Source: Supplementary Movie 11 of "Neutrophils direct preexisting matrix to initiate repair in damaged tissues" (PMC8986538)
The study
The authors tag existing extracellular matrix on organ surfaces of live mice with a fluorescent dye, injure the organ away from the tagged patch, and ask what happens to the tagged matrix and which cells are involved.

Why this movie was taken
It is a time lapse of wound areas of peritoneum 24 h after injury, in Lyz2Cre;Ai14 mice, whose myeloid-lineage cells express tdTomato (red). Matrix was tagged with NHS-FITC (green). Magenta is not explained in this caption; in related movies it is second harmonic generation (SHG) signal from rigid matrix structures, so it is probably that here. Yellow and white are presumably channel overlap. Per the methods, time-lapse tissue was embedded in agarose, in medium, at 35 °C. Single panel. The injury type, frame interval and total duration are not given, and no clock is printed. The caption mentions a 50 µm scale bar, but none is visible in the two frames seen. The wound is not marked. File order fits Movie 11, but the magenta channel leaves some doubt (Movie 9 is a similar, SHG-labelled view).

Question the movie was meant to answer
Where are the red cells and the green-tagged matrix around the wound, and does either change position over time?

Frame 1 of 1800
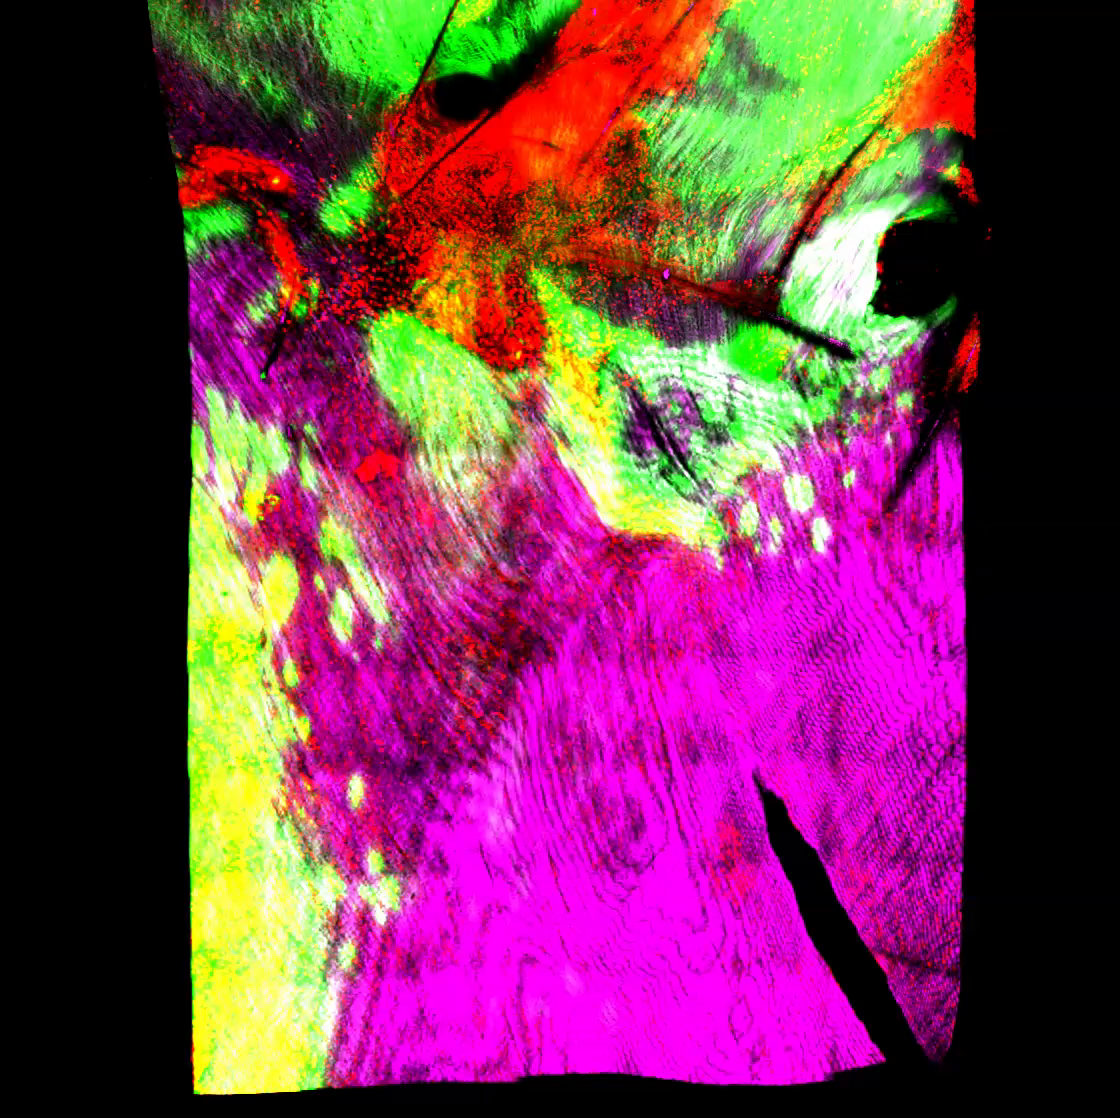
The peritoneum is a single layer of mesothelium over thin, collagen-rich connective tissue that lines the abdominal wall. After injury it must seal quickly, and myeloid cells, mostly neutrophils and then monocytes and macrophages in other wounds, are among the first to arrive. Here Lyz2-driven recombination marks these cells permanently with tdTomato, without separating the types. NHS-FITC bonds covalently to exposed protein amines, so it mainly tracks matrix that existed before injury. The third signal, probably SHG, would come from ordered fibrillar collagen, perhaps with striated muscle beneath. The experiment asks whether old matrix shifts, and whether myeloid cells shift with it.

At 24 h, myeloid cells are already massed in one region, forming a near-continuous sheet that breaks into scattered single cells at its margin. This is probably the inflamed wound area, though the wound is unmarked. FITC-tagged matrix lies beside and within this region as broad fibrous sheets, with smaller islands over the SHG-rich tissue. Much of that tissue is saturated, so single labelled cells lying over its aligned, wavy fibres could be hidden, although one loose cluster shows beside a dark slit. The islands could be matrix already displaced or simply patchy labelling. tdTomato and FITC overlap at several borders and along one flank, suggesting close contact, but saturation or stacked depths could also produce it. One frame cannot show movement.

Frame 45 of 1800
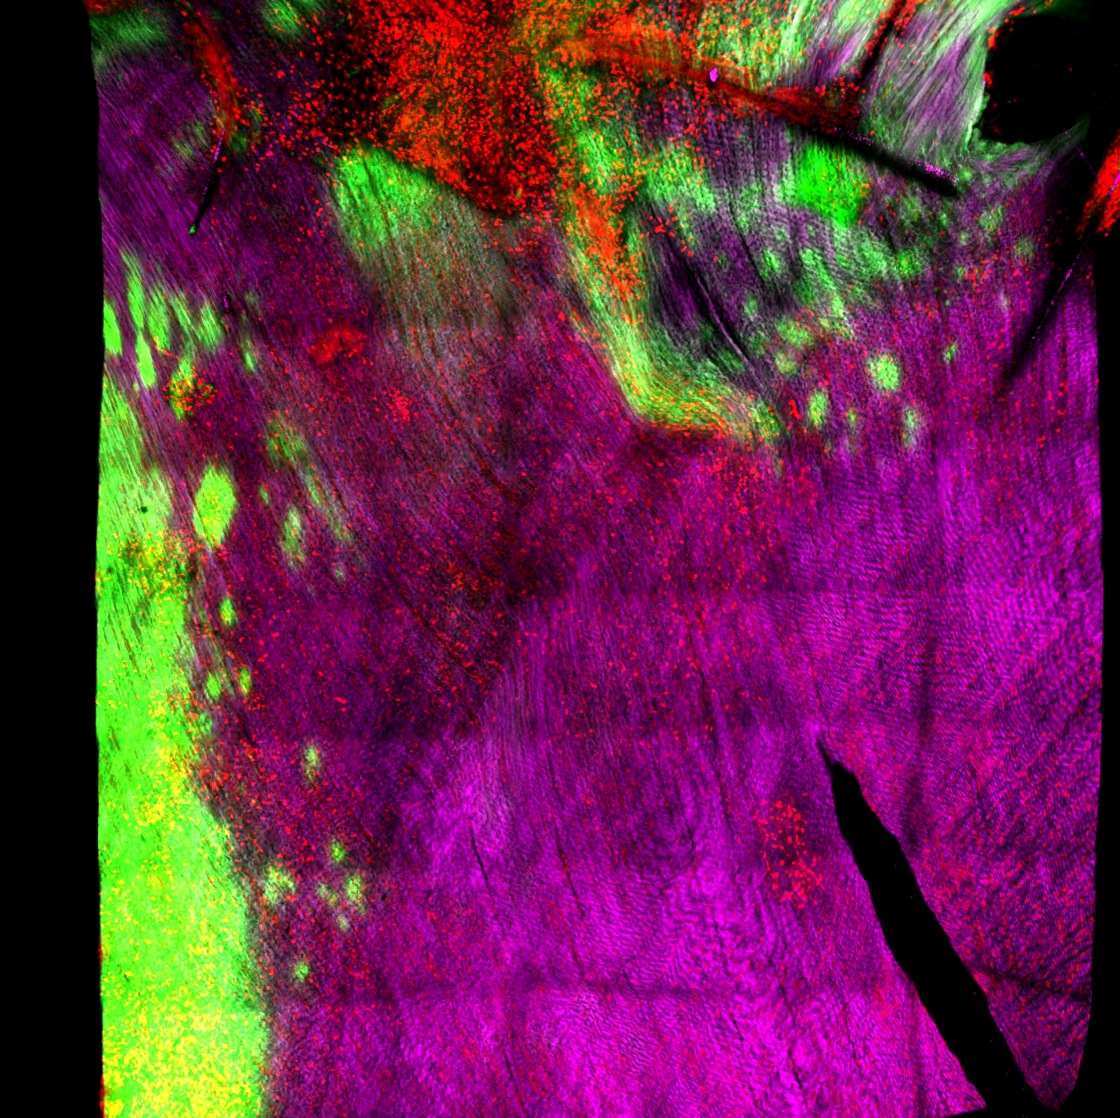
The myeloid cells and tagged matrix hold their arrangement over this interval. The FITC islands keep their spacing from the flank sheet, the myeloid mass and the slit in the tissue, so the shared enlargement and shift is a zoom rather than matrix flow. The abrupt drop in saturation spreads in sharp-edged wedges and is a display refinement, not loss of collagen or tag.

With saturation gone, the SHG-rich tissue proves to hold many myeloid cells, and much of the apparent overlap along the flank was saturation. Single tdTomato cells now stand out across the fibres, with a loose cluster beside the slit, more along the flank margin, and discrete cells over the FITC sheet. The dense mass also resolves into packed individual cells. Infiltration therefore extends well beyond the dense area, as expected if cells arrive from many vessels or from peritoneal fluid, though some may be resident macrophages. Contact with matrix is plausible, but nothing yet shows cells pulling it.

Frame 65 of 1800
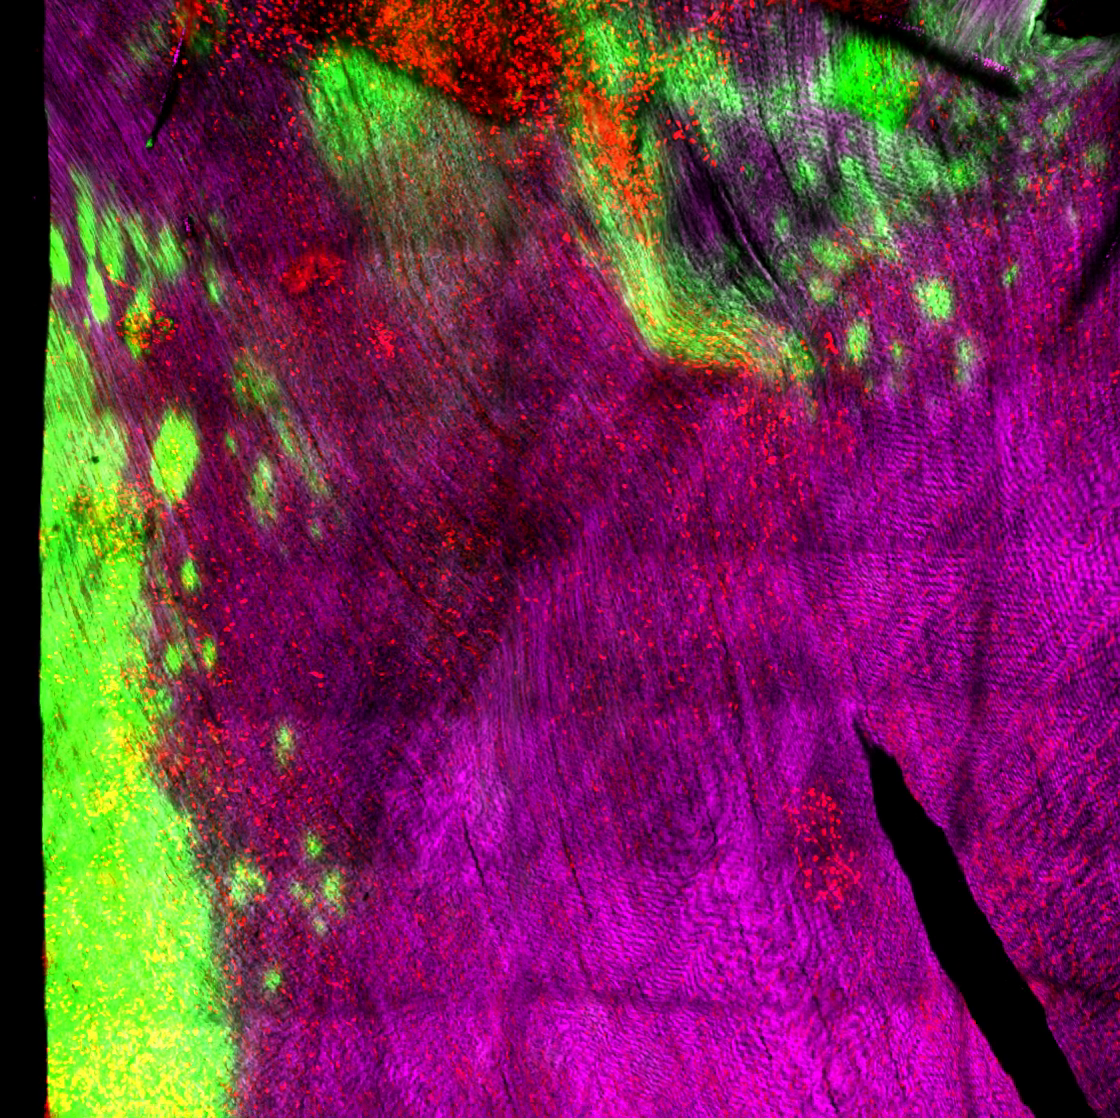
The myeloid cells and the tagged matrix show no resolvable movement. The FITC islands, flank sheet, slit and cell clusters all spread apart by the same proportion, as a continuing zoom would produce, and even small groups of tdTomato cells along the flank margin keep their pattern. Neutrophils in other inflamed tissues can crawl several micrometres a minute, so a pattern this fixed probably means little or no tissue time has passed, rather than that the cells are arrested. It therefore cannot yet count against matrix transport.

The myeloid cells are unevenly distributed: they crowd along the ragged edge of the flank sheet, around one FITC island near its upper end, and along the bent FITC band below the dense mass, yet spread thinly across much of the SHG-rich tissue. Such crowding could reflect local chemoattractants, adhesion to matrix edges or nearby vessels. It places cells where they could handle tagged matrix, but proximity alone does not show that they do.

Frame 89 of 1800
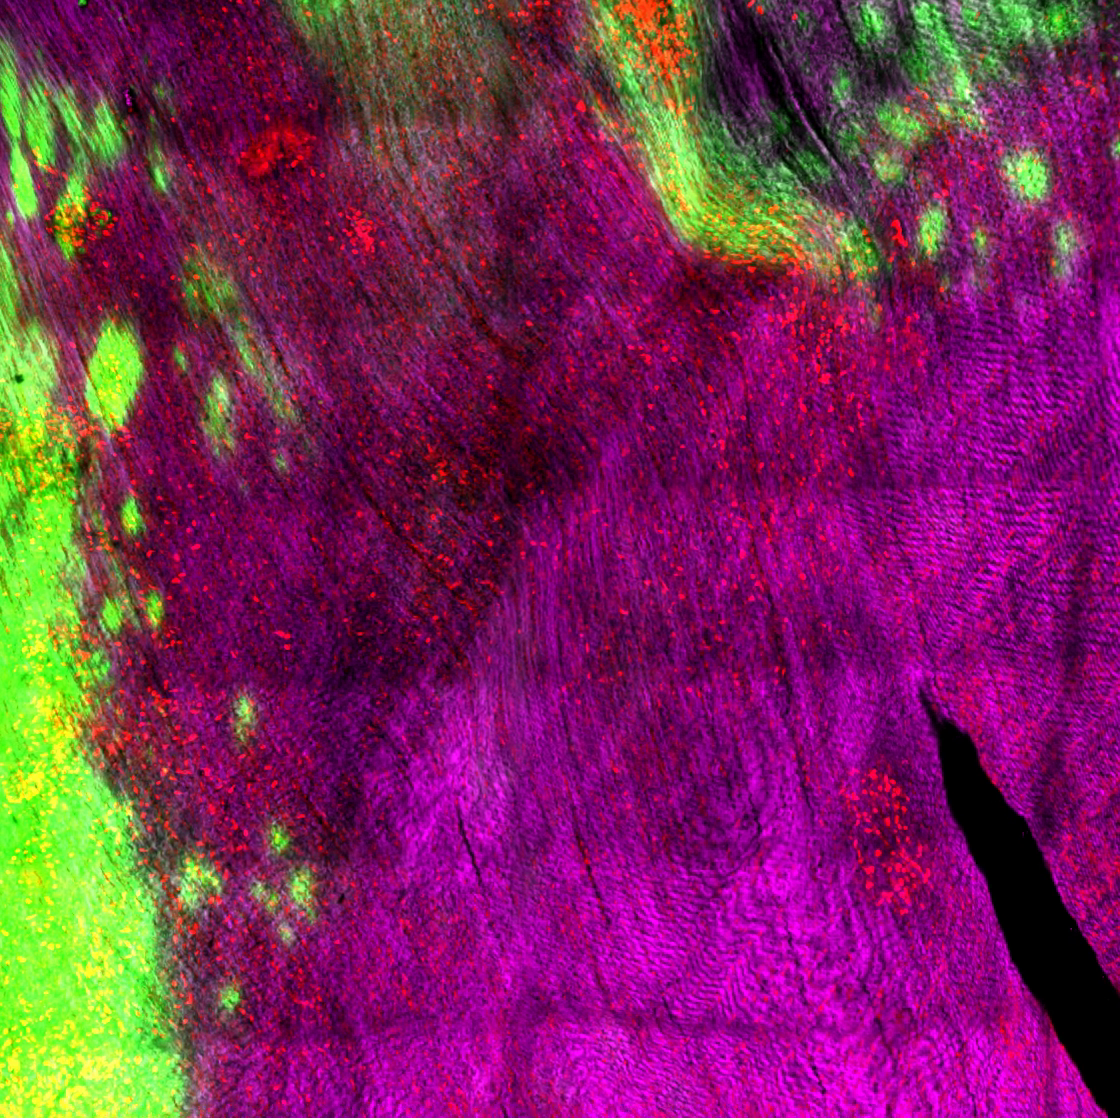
The myeloid cells and tagged matrix again stay in place relative to each other. The spacings among FITC islands, myeloid clusters and slit all grow by about a fifth, as expected from continued zoom, so neither cell migration nor matrix transport can be inferred. The dense myeloid mass has mostly left the view without dispersing.

The tissue's organisation is clearer. Several FITC islands and faint streaks are elongated along the local fibres, which would fit tagged matrix drawn along the fibre tracks, but equally dye that originally bound unevenly along fibre bundles. tdTomato cells lie over the largest island as well as around the flank sheet, and a rounded knot of cells sits on a smaller island near it, though a flattened view cannot show whether they are inside the matrix.

Away from the matrix, myeloid cells gather in the loose oval patch by the slit, probably a local recruitment focus or perhaps a resident immune cluster like those of other serous membranes. A compact tdTomato patch nearer the FITC sheets is partly diffuse haze, so it may be out-of-focus cells or autofluorescence as much as a true cluster.

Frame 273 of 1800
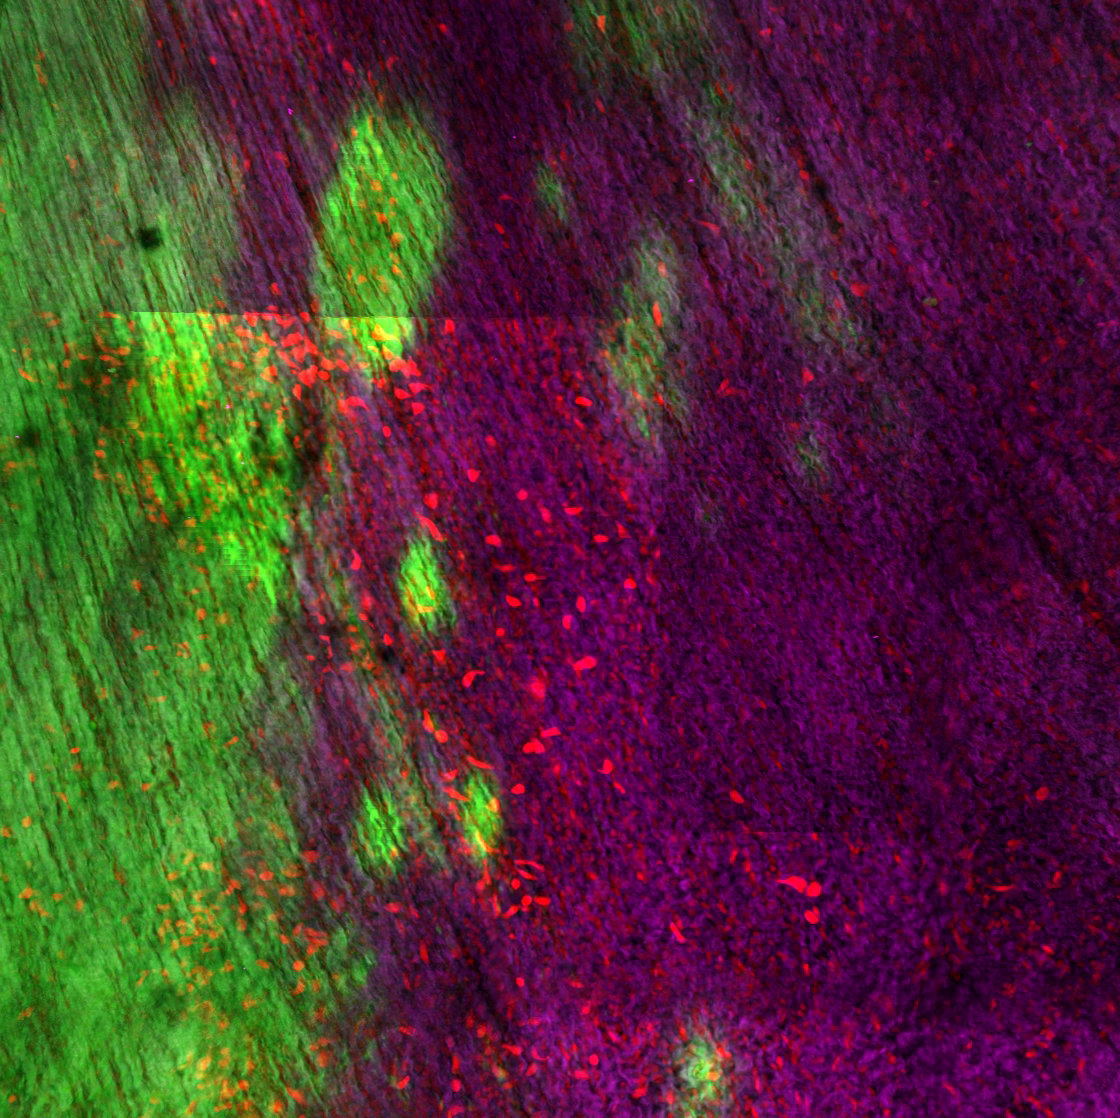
The myeloid cells and tagged matrix still show no net displacement: spacings between the FITC islands all grow about two and a half times, as a zoom toward the flank margin would produce, and recognisable cell groups keep their pattern. The sheet's late dimming coincides with sharper tile borders, so it probably reflects a display change rather than matrix breakdown.

Individual tdTomato cells are now resolved. Some are round, others elongated or curved, often beside FITC islands. Elongation could mean that they are crawling or squeezed between fibres, but shape alone cannot identify neutrophils or macrophages. Fine parallel strands run through the sheet and largest island, roughly matching nearby fibres, so the tag probably follows organised fibrous matrix rather than amorphous debris. Islands may be transported pieces or locally labelled bundles.

I should temper my earlier reading of myeloid crowding: near the largest island, the dense group ends abruptly at a straight tile border, so uneven detection may exaggerate the contrast in density.

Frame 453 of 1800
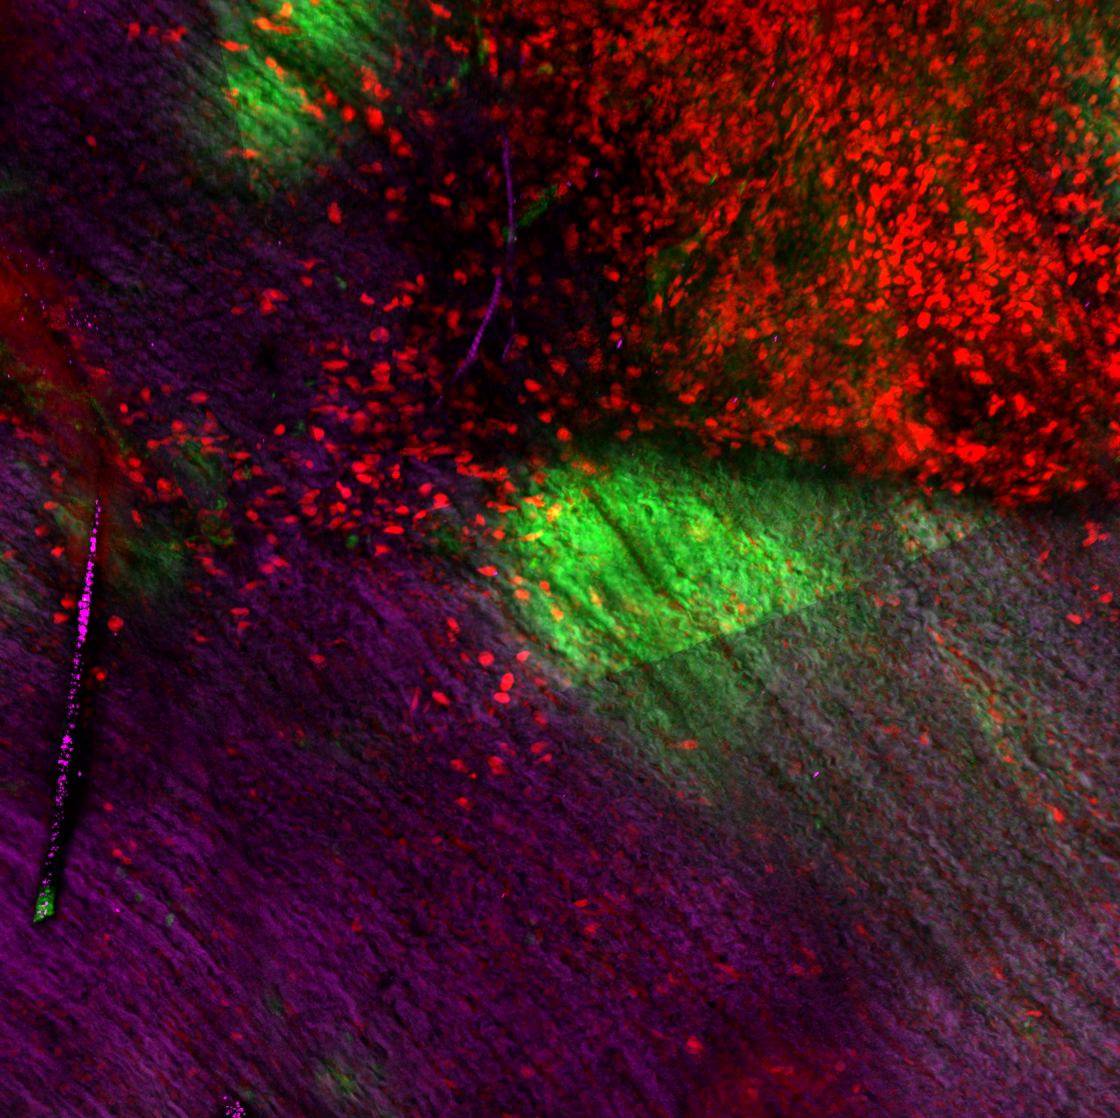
The myeloid cells and tagged matrix again keep their relative positions: the islands, cell clusters and FITC patch pass together as the view travels back to the dense mass, so this interval shows another region rather than migration or matrix transport.

On the way, the knot of tdTomato cells on one FITC island resolves into a round, lobed cluster of curved cells, with a thin line of cells leading to it. This could be a perivascular or milky-spot-like immune cluster, as known from other serous tissue, or myeloid cells gathered on tagged matrix. The compact tdTomato patch nearby, by contrast, is mostly haze with few cells, so I no longer count it as a dense focus.

In the dense mass, cells pack into round and elongated forms that thin gradually on one side but stop abruptly beside the FITC patch. That sharp limit suggests a physical boundary, such as a wound lip, tissue fold or cell-rich exudate. SHG is almost absent within the mass, either because collagen is lost there or because the cells cover it. Faint FITC strands run among the cells, so some tagged matrix probably lies inside the infiltrate, though its origin is unknown. The beaded, straight-sided rod is probably a hair or textile fibre on the surface, separate from the slit.

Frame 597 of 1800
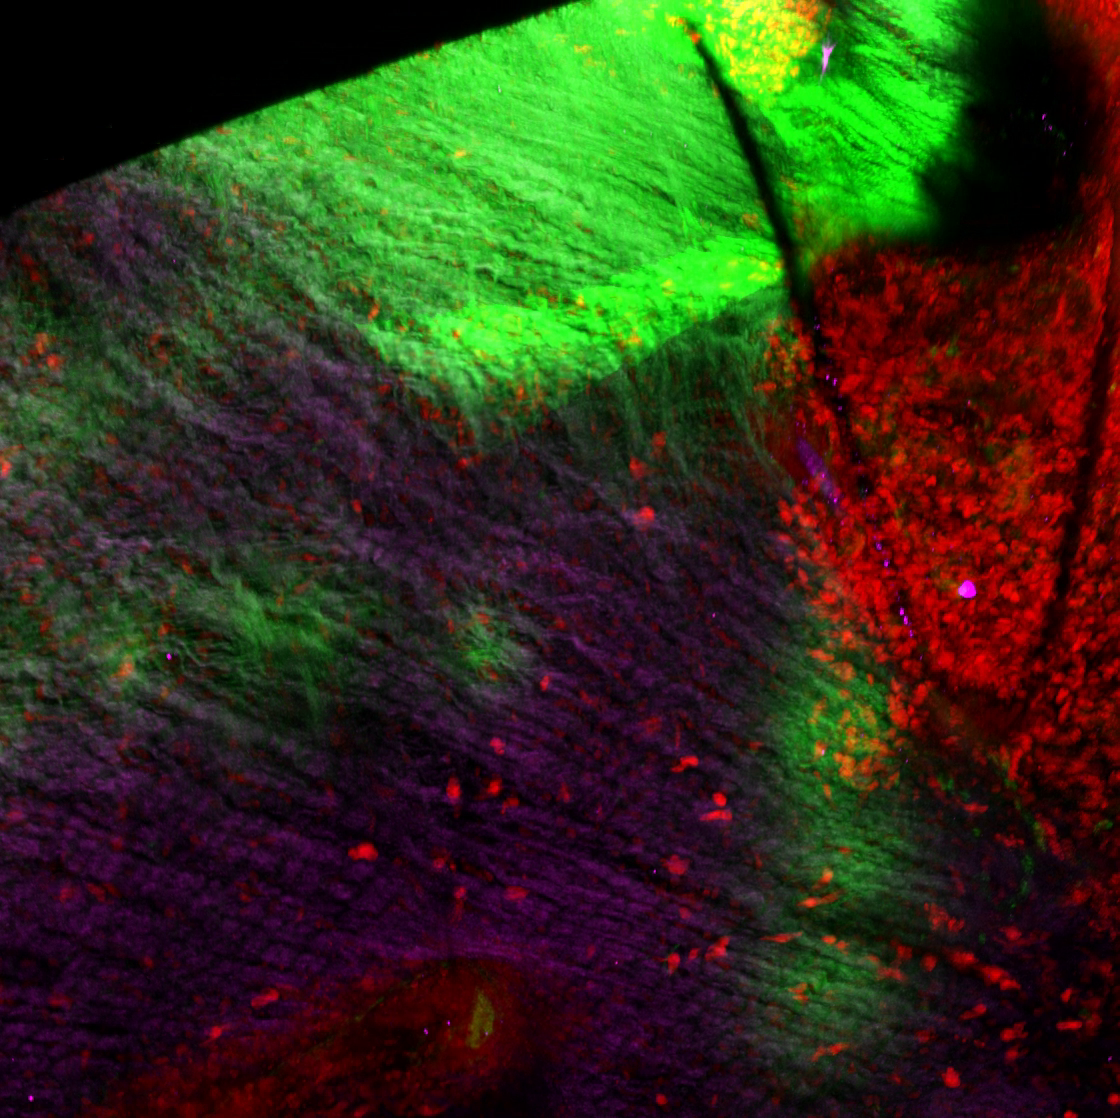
The myeloid cells and tagged matrix still show no movement relative to each other; the elongated FITC patch beside the dense mass keeps its shape and its cells as the view travels along the wound area to a much larger FITC sheet.

This sheet is finely and regularly fibrous, as expected of labelled connective tissue largely left in place. Its border frays into thin, dimmer strands that cross the local SHG fibres, and those nearest the myeloid mass curve toward it. Such strands could be old matrix under tension or being drawn out toward the wound, but torn edges or natural fibre branching would look similar. The sharp drop in brightness where they begin is probably a tile border, since they continue from the sheet.

Myeloid cells are sparse over most of the sheet but crowd onto the patch's end closest to the mass, suggesting that infiltration spreads onto adjacent tagged matrix. The direction of spread is inferred, not seen. Two smooth, tube-like bands with diffuse tdTomato-channel signal also pass through the view; one ends bluntly around a FITC-bright fleck. They show no packed cells inside, so they are probably autofluorescent overlying fibres rather than infiltrate.

